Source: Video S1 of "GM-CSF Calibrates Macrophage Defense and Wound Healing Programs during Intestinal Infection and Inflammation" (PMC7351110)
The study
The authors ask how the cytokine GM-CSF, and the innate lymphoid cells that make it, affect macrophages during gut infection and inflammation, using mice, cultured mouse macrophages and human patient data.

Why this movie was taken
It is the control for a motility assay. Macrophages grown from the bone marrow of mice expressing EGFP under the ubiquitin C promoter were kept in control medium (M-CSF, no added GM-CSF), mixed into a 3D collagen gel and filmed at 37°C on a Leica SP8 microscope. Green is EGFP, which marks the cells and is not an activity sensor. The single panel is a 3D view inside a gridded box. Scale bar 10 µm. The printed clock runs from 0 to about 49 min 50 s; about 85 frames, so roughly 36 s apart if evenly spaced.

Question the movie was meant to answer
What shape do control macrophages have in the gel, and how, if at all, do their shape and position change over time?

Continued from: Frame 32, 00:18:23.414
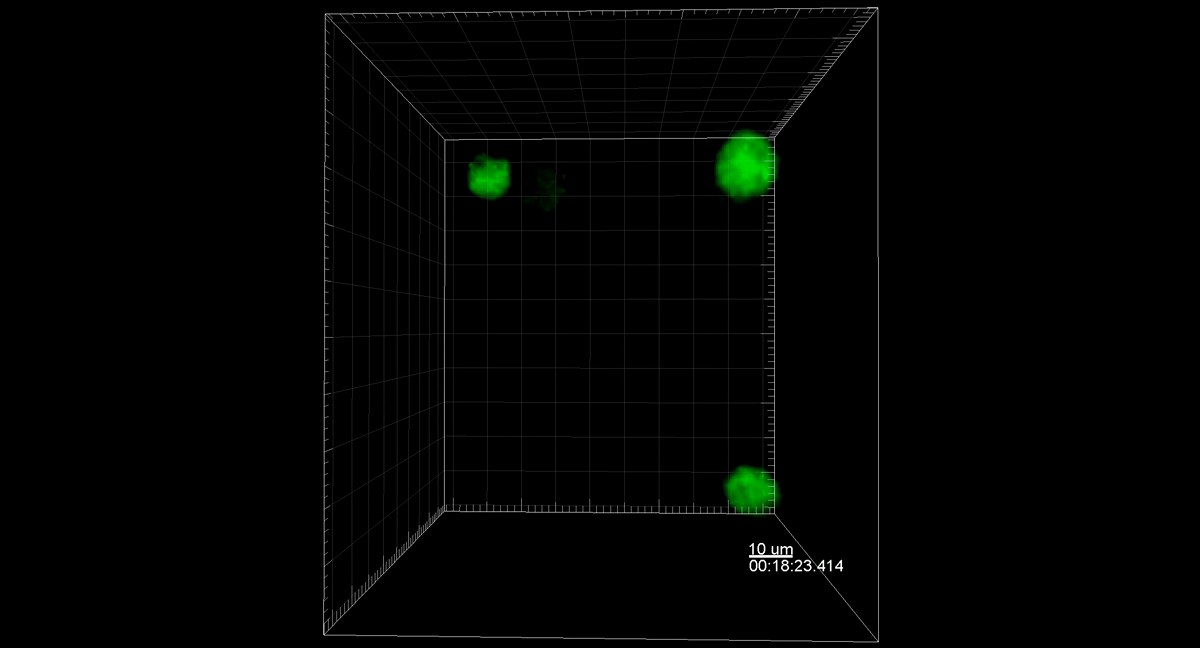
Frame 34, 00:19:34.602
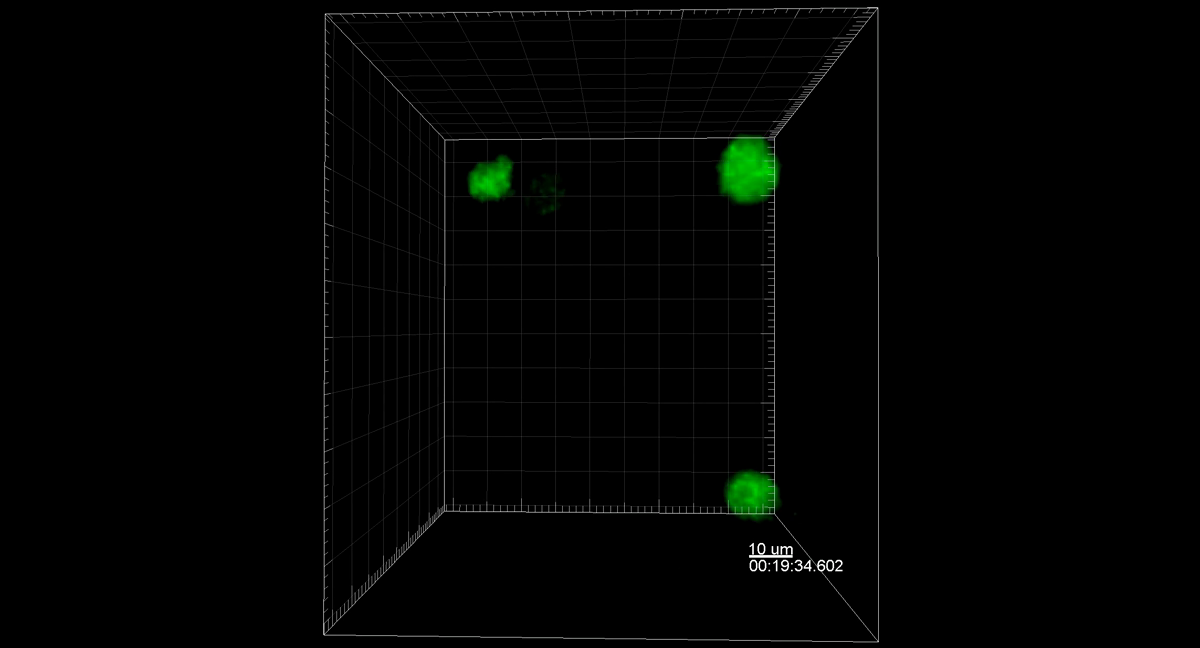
The brighter macrophage of the close pair has kept a protrusion at one site for two successive intervals, longer than most so far. The corner nearest its dim neighbour sharpens into a point by 18 min 59 s, then becomes a broader, rounded lobe about 2 to 3 µm long by 19 min 35 s. Actin may have extended the point before pressure-driven cytoplasm widened it, though EGFP fill cannot show this. The cell body does not advance independently, so lasting traction on collagen remains unproven.

The large macrophage loses its tapered end and bright core as all the cells jump together by about 1 µm, so altered optical sampling could explain that change. The lone cell shows a ring-like darker patch near its centre. A similar EGFP-poor patch, a few micrometres across and usually slightly lower in the cell, was present at the start and at several later times. It may be a vacuole or large endosome that excludes EGFP and turns in and out of view, although uneven sampling is still possible.

The dim macrophage remains a cluster of specks at about a fifth of its starting EGFP signal, without clear further fading over this short interval.

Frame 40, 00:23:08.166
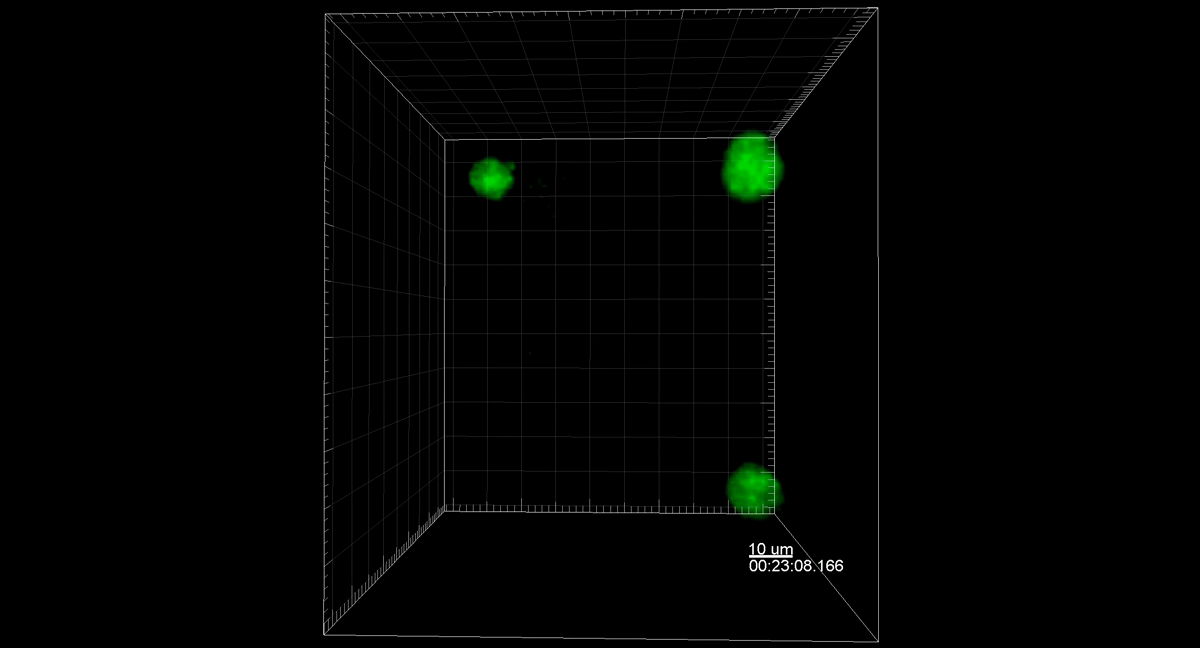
The brighter macrophage of the close pair keeps its favoured site active for nearly two minutes, but gains no ground from it. The lobe nearest its dim neighbour narrows into a knob-tipped finger by 20 min 10 s and shortens. By 21 min 21 s a second point flanks it, with the edge between them pulled inward. The active edge then moves to the cell's top, and by 23 min 08 s the cell is nearly round with a small knob back near the old site. The inward curve could mean cortical tension between two briefly held tips, but their loss argues against lasting traction.

The dim macrophage breaks into scattered specks that still span most of its former width, and by 22 min 33 s almost nothing is left. A cell sliding out of the sampled volume should shrink to a cap instead, and the other cells stay bright, so neither drift nor general bleaching fits well. Gradual EGFP leakage from a dying cell would fit, but no viability marker shows it.

The lone cell's darker patch is no longer central but a weaker one remains toward its lower side, so an EGFP-poor compartment is still possible. The lone and large cells stay compact, drifting together by about 1 µm.

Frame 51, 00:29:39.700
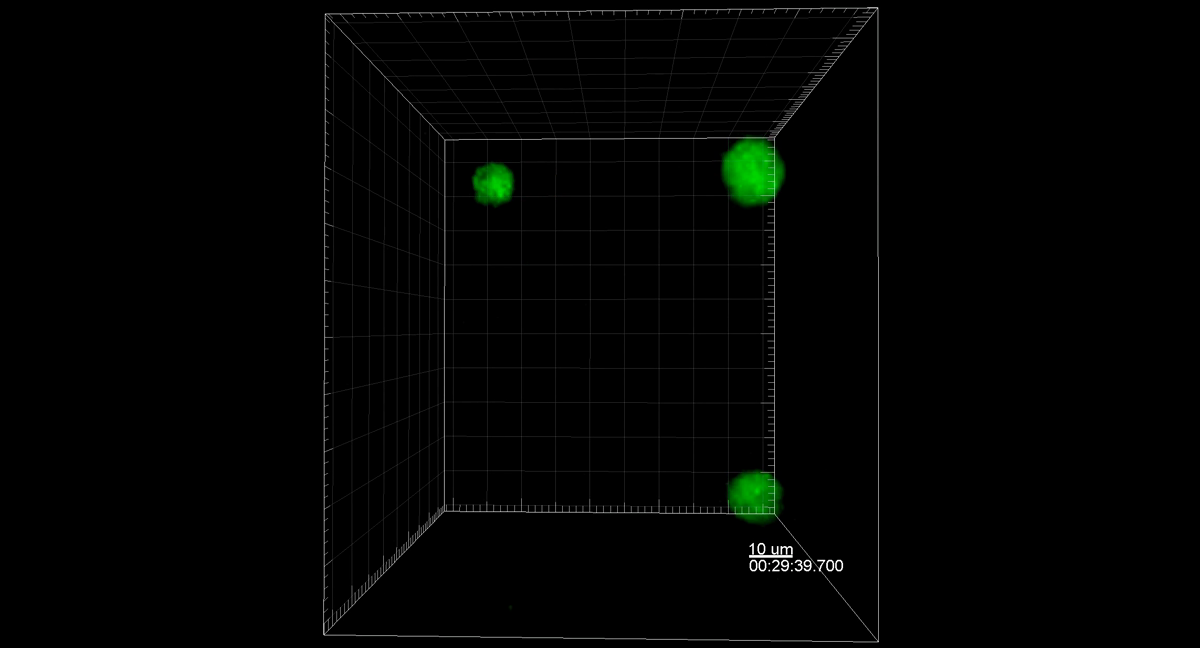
The brighter macrophage of the former close pair keeps searching on all sides without choosing a front. It is round at 24 min 19 s, then raises a narrow spike about 2 to 3 µm long near its vanished neighbour's site by 25 min 31 s. By 26 min 06 s the spike has given way to a blunt point on the opposite side, which shortens in turn. A knob-tipped projection toward the lone cell at 28 min 29 s is gone by 29 min 40 s, leaving the cell compact. The slender spike fits actin-driven extension better than a simple bleb, and repeated rounding suggests that cortical tension still wins over weak collagen adhesion.

The dim macrophage is no longer detectable from 23 min 44 s and does not return. Loss of EGFP from a dying cell fits its slow, speckled fading best, but it is not proven.

The large macrophage also makes brief extensions: faint ones above and below at 23 min 44 s, and a thin spike about 2 µm long below at 26 min 42 s, both soon gone. The lone cell stays compact. All three visible cells end displaced together by only about 1 µm over 6.5 min, almost all of it in one jump in the last interval, so none shows net migration.

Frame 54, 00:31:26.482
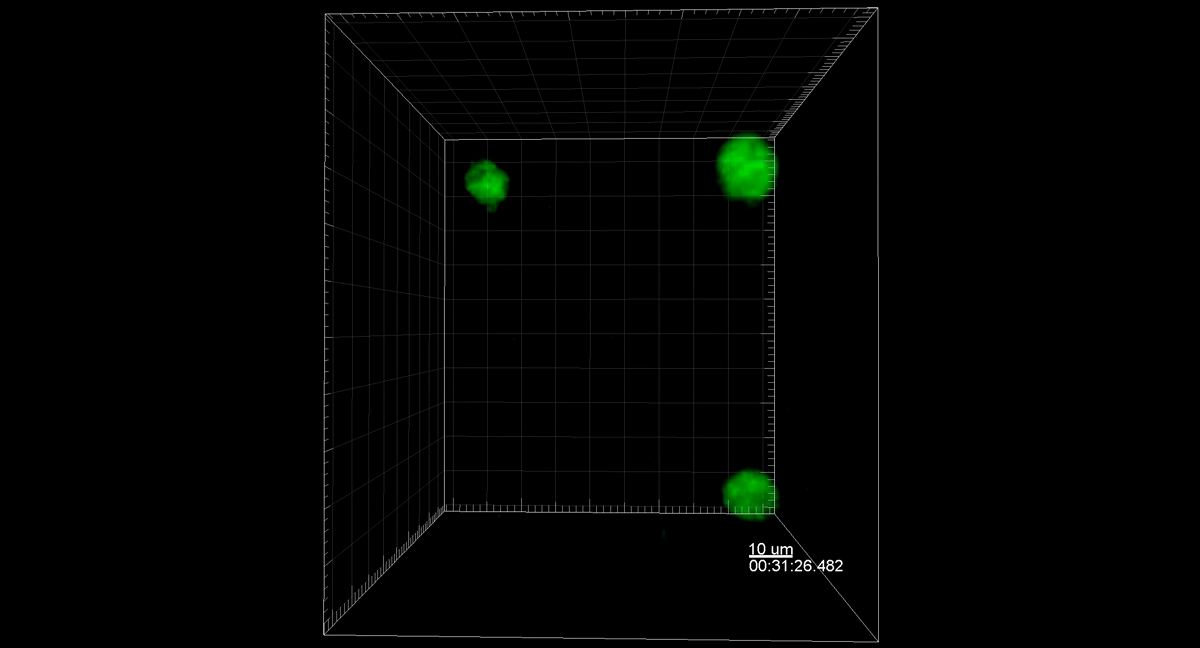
The brighter macrophage of the former close pair has resumed probing, again on the side facing the lone cell, but gains no ground. From a compact shape it puts out a forked projection about 2 to 3 µm long by 30 min 15 s. This shrinks to a single short point by 30 min 51 s, and a blunt, faint knob stands slightly further round the same edge by 31 min 26 s. This is roughly the side used at 28 min 29 s, so edge activity may be briefly biased there, perhaps by leftover local signalling or a nearby collagen fibre. Earlier switches of side argue against stable polarity. The forked, pointed shape fits actin-driven extension better than a single bleb.

The large and lone macrophages stay rounded, apart from a faint bump on the large cell's lower edge. All three shift together by about 1 to 1.6 µm, mostly in the last interval, which again indicates gel or stage displacement rather than migration.

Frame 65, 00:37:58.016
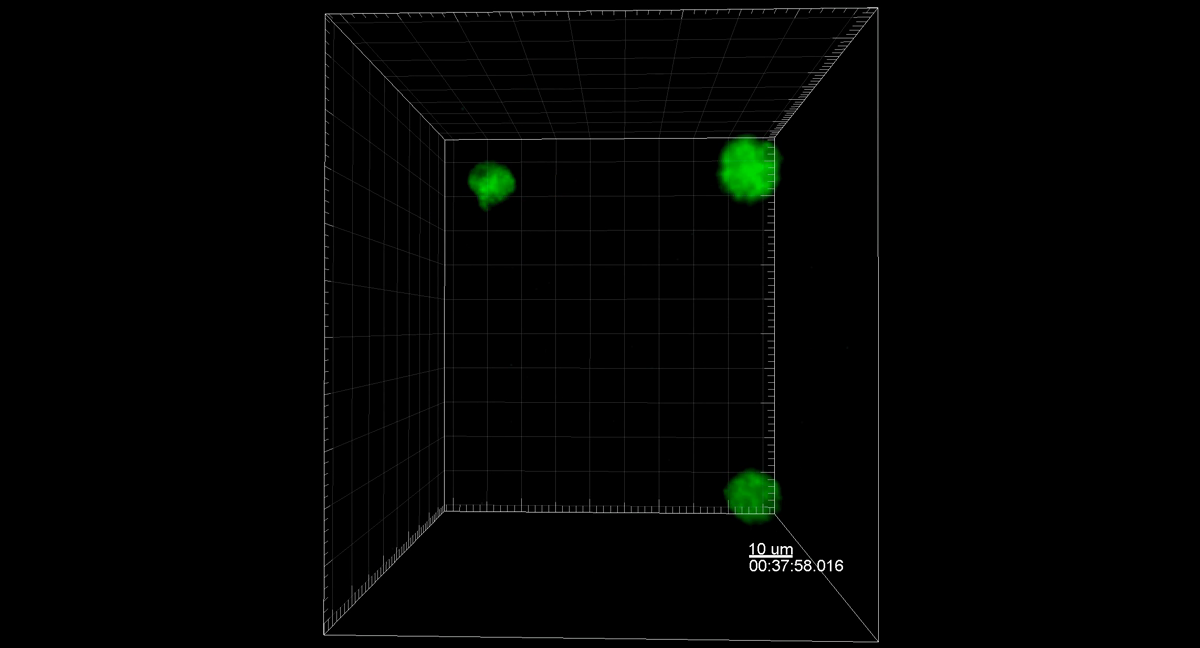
The brighter macrophage of the former close pair keeps cycling between probing and rounding, with no protrusion becoming a stable leading edge. Its knob is gone by 32 min 38 s, when the cell is broader, with a corner toward the large macrophage. It is lobed on more than one side at 34 min 24 s, compact at 35 min 36 s, and now tapers into a blunt projection about 2 µm long on its lower side. The repeated return to a sphere suggests that cortical tension restores the cell whenever local edge activity fades. The tapered base could mean that cytoplasm is being pushed into the projection.

Inside the cell, the part furthest from the lone cell has become consistently poor in EGFP since about 34 min, at roughly two thirds of the level elsewhere in the body, after varying more earlier. It keeps its side while the protrusions change theirs. A vacuole that excludes EGFP or a thinner part of the cell could cause this.

The large macrophage briefly shows a bump on its upper edge and later specks below it, both soon gone, so it too may make small, short-lived extensions. The lone cell stays round. Both shift together by only about 0.5 µm; the probing cell's body shifts about 1 µm, mostly sideways to its projection, so this looks more like reshaping than migration.

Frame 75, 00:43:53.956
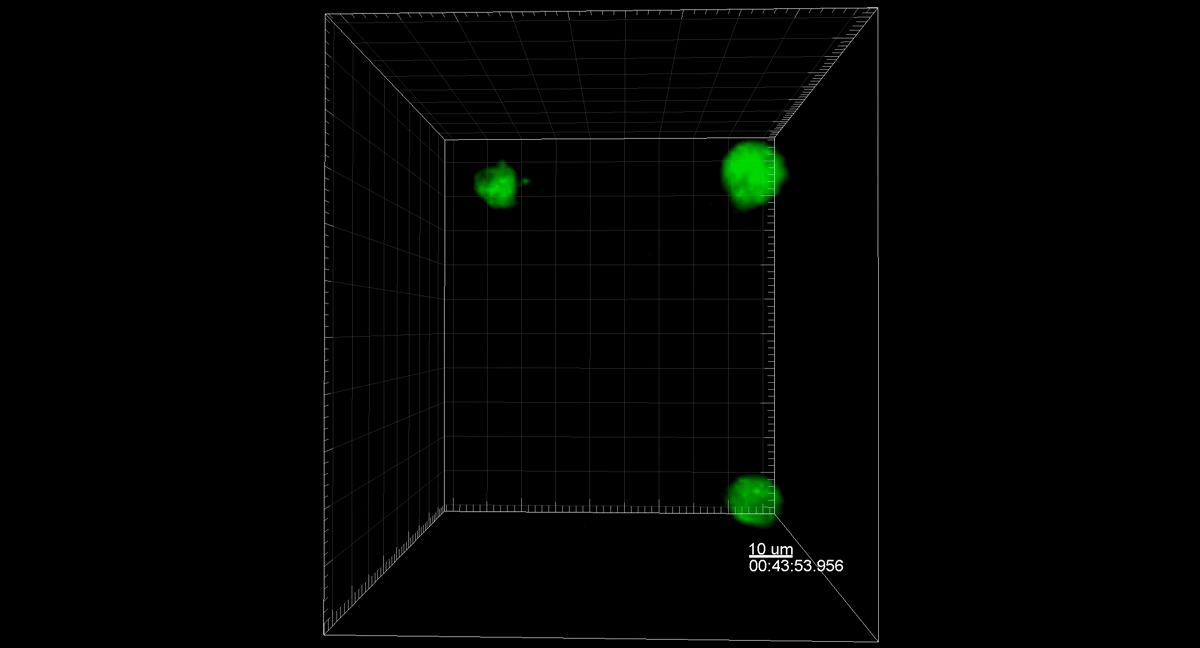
The brighter macrophage of the former close pair is still probing, now with its furthest reach toward the large macrophage. The lower projection thins to a knobbed tip at 38 min 34 s. By 39 min 09 s a broad lobe bulges further round the edge instead, and it is gone by 40 min 20 s. A short point on the side away from the large macrophage at 41 min 31 s also vanishes, and the cell is nearly round with a small point on top at 42 min 07 s. It then swells toward the large macrophage: its body leans that way by about 1.5 µm relative to the other cells between 42 min 07 s and 43 min 18 s, led by a squared corner. By 43 min 54 s an EGFP spot lies about 2 µm beyond the same edge. This is a brief protrusion with cytoplasm following, not yet migration.

Because the corner came first and a faint strand joins spot and cell, the spot is probably the swollen tip of a thin actin-based extension; a shed fragment is less likely. All three cells look about 10 to 20% brighter from 43 min 18 s, an imaging change that may make thin extensions easier to see.

The large macrophage tapers slightly at its lower end and the lone cell stays round. Their shared shift of about 1 to 1.4 µm still fits drift.

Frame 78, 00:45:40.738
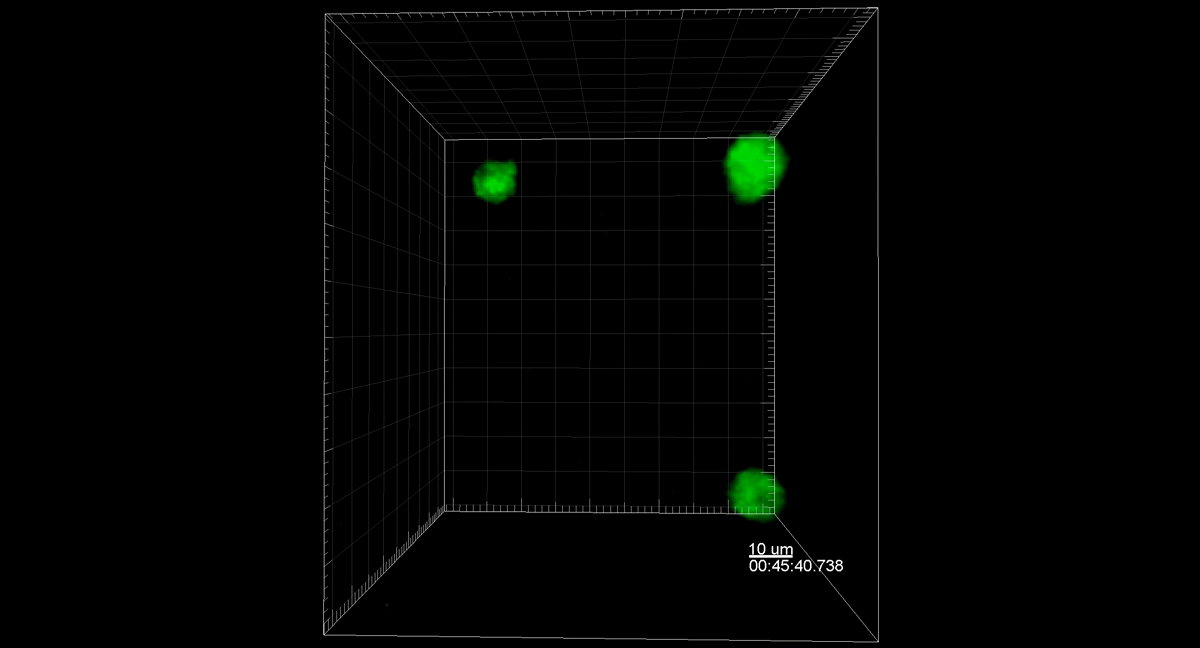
The brighter macrophage of the former close pair has pulled back its furthest reach, and its edge activity has moved round to the top and back toward the large macrophage. The isolated EGFP spot is gone by 44 min 30 s, leaving only a faint trace at that edge, which favours the tip of a withdrawn thin extension over a shed fragment. At that time a knob about 2 µm long stands on top, where there had been only a small point. The knob is gone by 45 min 05 s, leaving the cell nearly round with a low bulge below, and by 45 min 41 s a blunt corner has formed on the upper side nearest the large macrophage. The body's lean toward the large macrophage falls to about half, so even its longer extension probably gained no lasting hold on collagen.

The large and lone macrophages stay compact, and the lone cell's faint darker patches change little. All three cells jump together by about 1 to 1.5 µm in the last interval, which again fits drift rather than migration.

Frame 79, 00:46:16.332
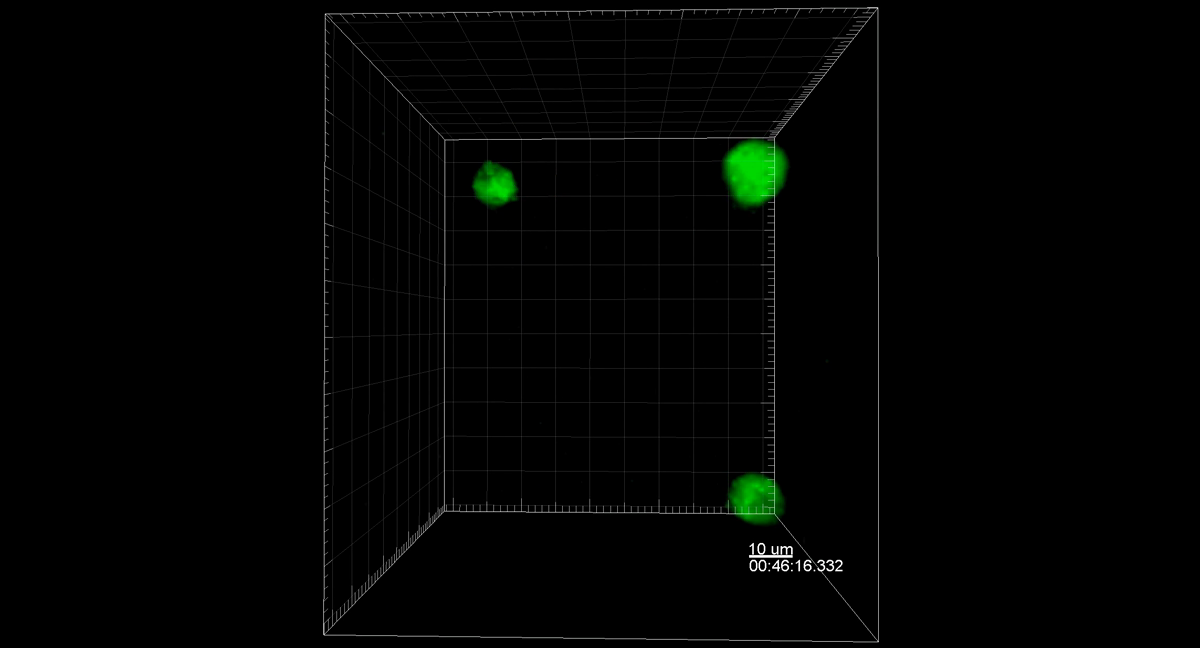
The brighter macrophage of the former close pair has taken back the blunt corner nearest the large macrophage within one 36 s interval. It now shows a small bump on top and a short point, about 1 µm long, on the side facing the lone cell. Edge activity has therefore moved again without building on the last site, as expected if its protrusions gain no lasting hold on collagen and cortical tension draws them in.

The large macrophage is rounder, with less taper at its lower end, where faint EGFP specks fringe the edge. They resemble the short-lived specks seen there earlier and could be tips of small extensions, although weak detection at the margin could also produce them.

The lone cell stays compact and round. All three cells shift together by about 1 µm, back against the jump of the previous interval, so drift or stage movement remains likelier than migration.

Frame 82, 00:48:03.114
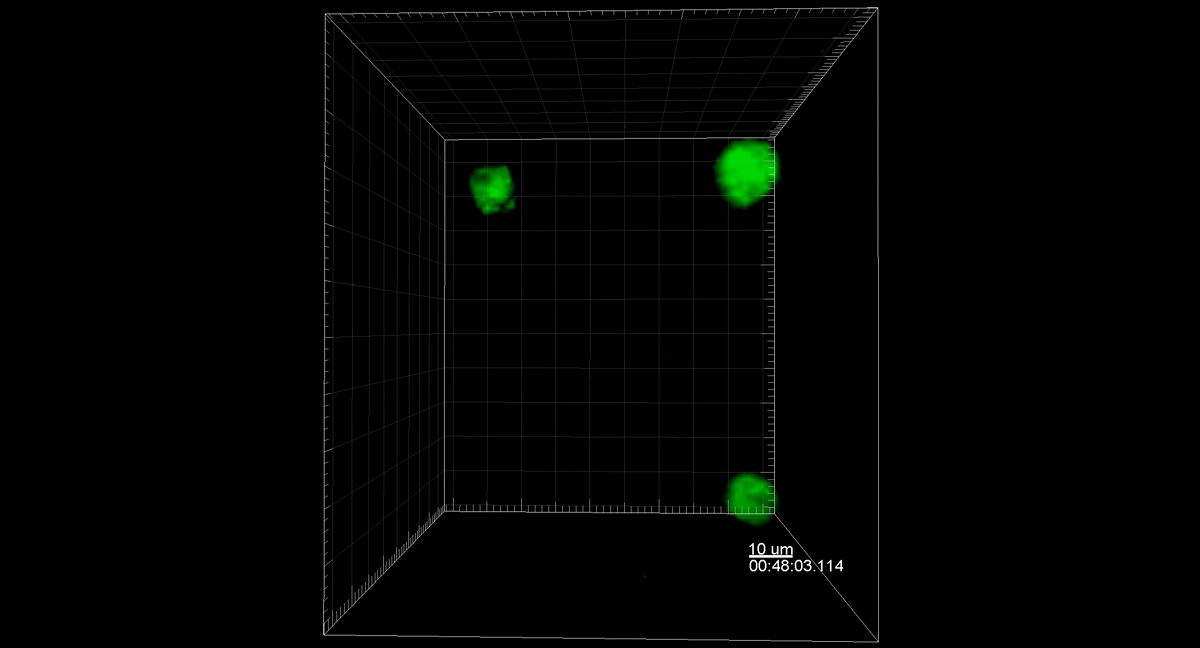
The brighter macrophage of the former close pair is concentrating its edge activity on the side facing the lone cell and holding it there for nearly two minutes, unusually long for this cell. The short point there becomes a thin, hooked extension about 2 µm long by 46 min 52 s. By 47 min 28 s a broader lobe has formed beside it, with an EGFP speck just off the edge, and by 48 min 03 s the two form a ragged, notched margin. Actin-driven extension followed by cytoplasm flowing in would fit this order.

The body's EGFP shifts about 1 µm toward this side relative to the lone cell. The opposite part was already poor in EGFP and does not empty further, so reshaping into the lobe is as likely as the start of traction. A new corner on top shows that other sites remain active.

The specks below the large macrophage are gone, and it and the lone cell stay compact. All three jump sideways together by about 1 to 1.5 µm in the last interval only, again consistent with drift.

